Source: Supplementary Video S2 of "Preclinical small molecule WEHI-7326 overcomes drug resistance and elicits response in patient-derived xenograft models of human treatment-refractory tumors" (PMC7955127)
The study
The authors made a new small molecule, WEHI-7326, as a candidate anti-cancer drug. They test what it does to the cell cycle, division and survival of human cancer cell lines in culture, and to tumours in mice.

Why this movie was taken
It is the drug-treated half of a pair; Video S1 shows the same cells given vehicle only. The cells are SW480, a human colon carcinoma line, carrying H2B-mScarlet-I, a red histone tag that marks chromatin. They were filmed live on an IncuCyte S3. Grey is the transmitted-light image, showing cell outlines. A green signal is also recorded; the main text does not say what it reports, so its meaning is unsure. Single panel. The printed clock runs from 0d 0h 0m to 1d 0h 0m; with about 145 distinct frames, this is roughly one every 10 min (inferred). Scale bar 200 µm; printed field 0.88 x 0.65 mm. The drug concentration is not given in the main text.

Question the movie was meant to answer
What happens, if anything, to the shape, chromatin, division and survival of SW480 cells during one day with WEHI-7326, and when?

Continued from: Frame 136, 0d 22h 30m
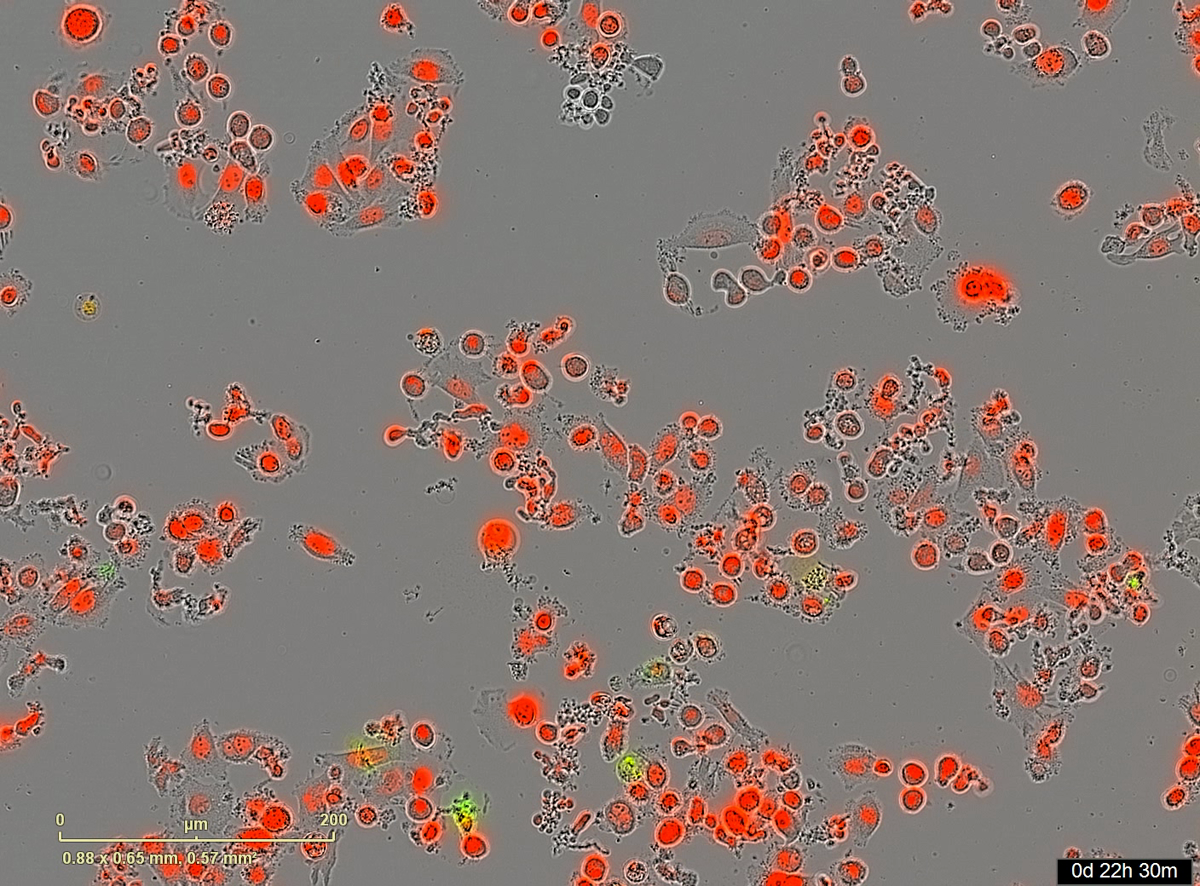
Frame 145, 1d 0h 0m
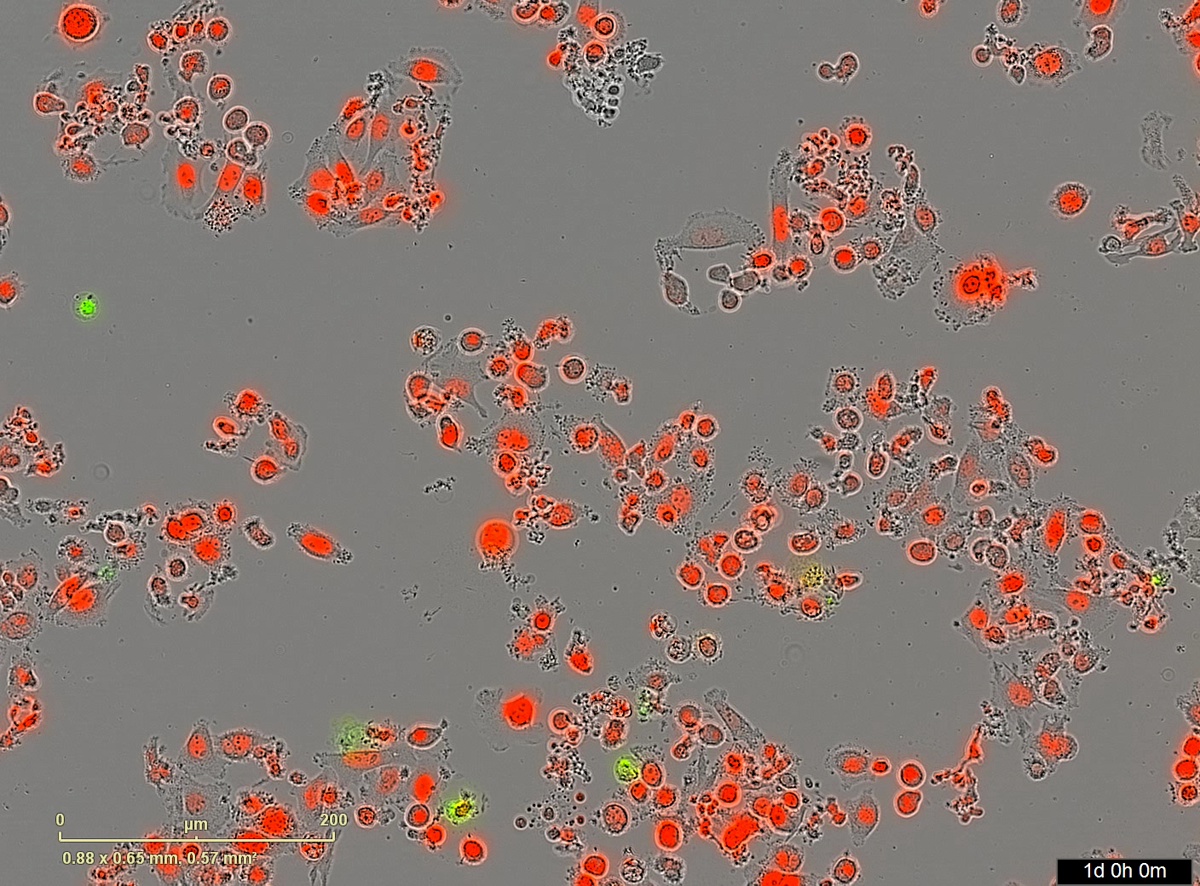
By the end of the day, SW480 cells are still following WEHI-7326's main path: entry, prolonged mitotic hold, then death. Beside the large lower island, a second long-held sphere, already drawn out at 22h 30m, becomes a long tapered body by 23h 20m and thin, H2B-containing strands by 24h, after about ten hours round. It lies among the first one's fragments, leaving two of the four. At the top, the H2B-poor remnants shrink from smooth blisters to mostly dark granules. Late entry probably continues between the left and central clusters, where a spread cell becomes a sphere trailing a fibre by about 23h 10m.

Some cells have escaped or never entered. The isolated elongated cell stays spread with one oval nucleus, in which dark nucleoli are visible again, so it is back in interphase. The upper-left islands keep flat cells, and a narrow H2B-bright cell in the upper-right clump is one that has stayed spread all day rather than slipping. The two-lobed cell nearly becomes one body at 23h 10m and is two-lobed again at 24h, which favours blebbing over division. I see no convincing anaphase.

An isolated, swollen dead-looking body loses its visible H2B over about an hour while the undefined signal rises to the end. This supports late membrane failure, probably after death, although most fragments remain negative.

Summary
SW480 cells normally round up in mitosis, attach chromosomes to the spindle, divide and respread. With WEHI-7326 they round up but almost never visibly finish. At 0h most are flat, interphase cells. Staggered rounding, with H2B-labelled chromatin drawn into compact masses and retraction fibres left behind, is evident by 1h. By 3h 20m entry outpaces exit. An approximate count of refractile spheres rises from about 10 to a plateau of about 110 at 8h to 11h, then falls to about 55 by 24h; in the vehicle movie it stays between about 17 and 50. This probably reflects spindle-checkpoint restraint of APC/C, which the movie cannot show.

From about 9h 20m, long-held spheres become lobed, bead and fragment, and by 16h breakup outpaces entry. This resembles apoptosis, probably as survival proteins decay. Holds range from about four to fifteen hours. A minority slip out undivided: the first flattens by 7h 50m in the left cluster, and others follow to 22h 30m. Late entrants still round and hold through the day. By 24h, fragments, persistent spheres, slipped cells and some never-rounded flat cells coexist.

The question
The movie answers most of it. Cells round progressively from the first hour, accumulate by 8h, and many fragment by 16h and 24h. I saw no convincing anaphase or pair of spread daughters. The vehicle movie shows that this sampling would catch them: followed cells round, in some a bar of H2B appears, and they split into two spreading daughters, with about 70 min from rounding to splitting in two cells timed closely. So mitotic entry continues with the drug while completion fails, and death mostly follows a hold of hours. Blurred H2B signal does not resolve the mitotic stage in treated cells or separate death in mitosis from death after slippage. One field per condition is a limited comparison, and the molecular target is not shown.

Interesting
First, raggedness does not predict death. At least seven cells went from sphere through a ragged stage to flat with one nucleus: three in the left cluster, the isolated cell, one between the right island's lobes, one below the central island and one in the upper-left island. They may be tetraploid survivors of slippage, as in other arrested lines where slippage and death compete (PMC3006339). Confidence is fairly high for the isolated cell and the left cluster, moderate for the rest; tracking cyclin B1 and DNA content after drug washout would test it.

Second, cells with extra DNA behave differently from one another. A probably binucleate cell formed one large sphere at 4h and broke up after six hours; a giant cell rounded by 2h 30m and is still rounded at 24h; the notched-nucleus cell never rounded. Polyploidy may alter arrest, or some may be poorly attached or senescent. Confidence is low; sorting cells by ploidy and staining for phospho-histone H3 and senescence markers would help.

Third, the undefined signal appears after corpses swell, once within ten minutes of collapse and twice as H2B faded, and it also marks debris in the vehicle movie. Most fragments lack it. It probably reports late membrane failure. Confidence is moderate; pairing it with a caspase-3/7 reporter and a membrane-impermeant DNA dye would test this.

